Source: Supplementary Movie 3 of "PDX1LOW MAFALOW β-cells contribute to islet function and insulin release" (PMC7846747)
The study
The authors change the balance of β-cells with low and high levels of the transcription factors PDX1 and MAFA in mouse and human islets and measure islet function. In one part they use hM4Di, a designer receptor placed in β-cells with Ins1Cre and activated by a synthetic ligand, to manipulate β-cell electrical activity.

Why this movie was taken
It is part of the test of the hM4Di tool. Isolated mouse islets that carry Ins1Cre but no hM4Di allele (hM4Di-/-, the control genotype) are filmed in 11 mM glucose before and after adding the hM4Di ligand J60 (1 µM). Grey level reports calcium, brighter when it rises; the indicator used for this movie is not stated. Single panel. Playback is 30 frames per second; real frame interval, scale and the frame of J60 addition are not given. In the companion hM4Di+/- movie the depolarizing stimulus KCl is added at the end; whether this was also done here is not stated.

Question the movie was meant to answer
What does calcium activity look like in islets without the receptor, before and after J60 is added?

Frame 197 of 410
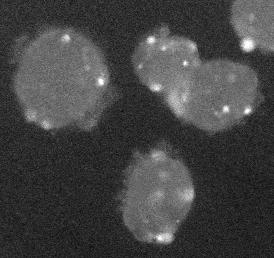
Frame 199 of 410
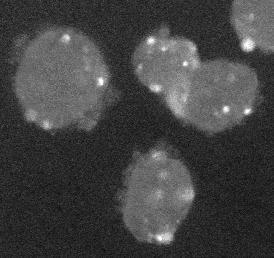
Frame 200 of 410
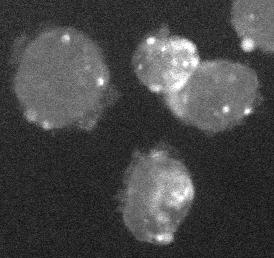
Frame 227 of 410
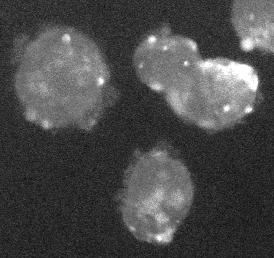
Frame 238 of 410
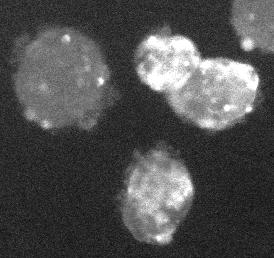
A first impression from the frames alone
Sites that held raised calcium at 11 mM glucose are the ones that drop below saturation on the KCl plateau. Seen: the lone islet's tip cluster is among the brightest sites up to 391, and the larger paired islet's contact patch is raised from about 24 to 391. At 398 and 410 almost everything else is saturated, but a grey area lies at the lone islet's lower tip and a grey streak lies near the contact. For the tip cluster this looks like an absolute fall, because it was displayed near white before the stimulus and grey after it. Established: sustained depolarisation and sustained high calcium inactivate voltage-gated calcium channels. Inference: cells already depolarised or calcium-loaded may have fewer available channels, may be a cell type that KCl handles differently, or may have lost indicator. The islets also become smaller at this point, so the cells may have left the focal plane.

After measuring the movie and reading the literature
Bright islet spots mostly stay bright after KCl
One bright cluster at the edge of one mouse islet really does dim after KCl, but none of the 27 bright spots measured inside the islets falls below its earlier level, so raised calcium beforehand does not mark the sites that drop.

The first reader proposed that places already holding raised calcium at 11 mM glucose are the ones that fall below saturation once KCl is added. The decisive test, unclipped per-cell baseline against plateau, cannot be run: after frame 393 most tissue is clipped white. What can be counted speaks against the rule.

Of 62 bright spots before KCl, none of the 27 inside the islets falls below its earlier level; 13 of 35 at the edges do, across all four islet objects. If a shift of 3 px is allowed, only two still fall, one of them marginal. Brightness before KCl does not correlate with brightness after it (rho = 0.08). One result points the other way: edge spots that fell were brighter beforehand than other edge spots (p = 0.025). That is partly expected, since a bright spot falls below its own level more easily, and edge spots left unsaturated were not brighter than saturated ones (p = 0.27).

The first example is real. The cluster at the lone islet's lower tip brightens slowly to about 242 grey levels, then drops to 162-170. Outlines pull in at frames 394-396, but the tip goes on fading until about frame 406 while the outline is steady. The fall disappears under a 4 px shift of the mask, which then includes islet body.

The second example is not a fall. The contact patch rose with KCl from 177 to saturation and settled at 227-237, still above its earlier level.

The source figure helps. Fig. 7h plots a control Fura2 340/385 trace whose peaks match the larger paired islet. After KCl it spikes, loses roughly a third of its rise, then partly recovers. If the match is right, as I infer, the whole islet relaxes and clipping reveals only its weakest parts.

In the companion movie with KCl, none of 13 interior and two of 13 edge spots end slightly lower, though its bright background makes it a weak test.

The cause at the tip is untested. Slow ramping, weak coupling to islet waves and edge position fit damaged or loosely held cells that leaked indicator or moved. Channel inactivation is known from a beta-cell line, and bias to outermost cells in dye-loaded isolated islets is known. What is left as new is one unexplained cluster in one islet. Unclipped 340 and 385 nm frames would show whether it lost calcium or dye.

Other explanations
1. Channel inactivation in pre-loaded cells (about 7% at the tip, about 3% as a general rule). For: the tip fall is gradual; edge fallers were brighter beforehand (p = 0.025). Against: 0 of 27 interior bright spots fall; no overall correlation of pre with post level (rho = 0.08); the contact patch rose. The needed test (unclipped per-cell baseline against plateau) cannot be run.

2. Tip cells moved out of plane or detached (about 40% as main cause at the tip). For: outlines retract in all objects and edge spots fall in all objects. Against: stable silhouette from 396 to 406 while the signal drops. No z-data, so untested.

3. Indicator loss from damaged cells (about 35% at the tip). For: slow ramp, weak coupling, edge position. Against: no separate 340 and 385 frames, so untested.

4. Alpha or delta cells (about 10%). For: edge position. Against: KCl also depolarises them (established knowledge); no marker, untested.

5. Display rescaling at KCl (under 5%): background rises by only about 5 grey levels at the step.

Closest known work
PMC7846747 (source, opened): plots the KCl spike and partial fall, probably for one islet of this movie; not local sites.

PMC4126658 (opened, passages): calcium-current inactivation during long depolarisation in INS-1 832/13 cells. Same proposed mechanism; differs in being patch clamp on a cell line, without imaging of pre-loaded cells in islets.

PMC3554663 (opened, passages): in isolated islets the dye is trapped in the outermost cells and imaging is biased to the perimeter. Relevant to edge sites; no passage found on KCl responses of bright sites.

PMC4052007 (title and opening only): loss of responding beta cells in db/db islets; a disease model.

Left as new: only an unexplained fade of one edge cluster in one islet. Seven title-and-abstract searches found no paper relating a site's pre-KCl calcium to its KCl plateau.

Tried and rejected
Repeated frames: none. Display rescaling at KCl: rejected. In-plane retraction as the full cause at the tip: rejected, since it still falls with a 3 px allowance and fades with a stable outline. General rule of baseline against drop: rejected, 0 of 27 interior and rho = 0.08 overall; the same test does find the contact patch and the tip. AUC in the pair: set aside as unstable under shifts. Brighter edge fallers (p = 0.025): kept as evidence against my reading, weakened by the unsaturated-against-saturated comparison (p = 0.27). Repeat in movie 4: not seen. Movies 1 and 5: no KCl.

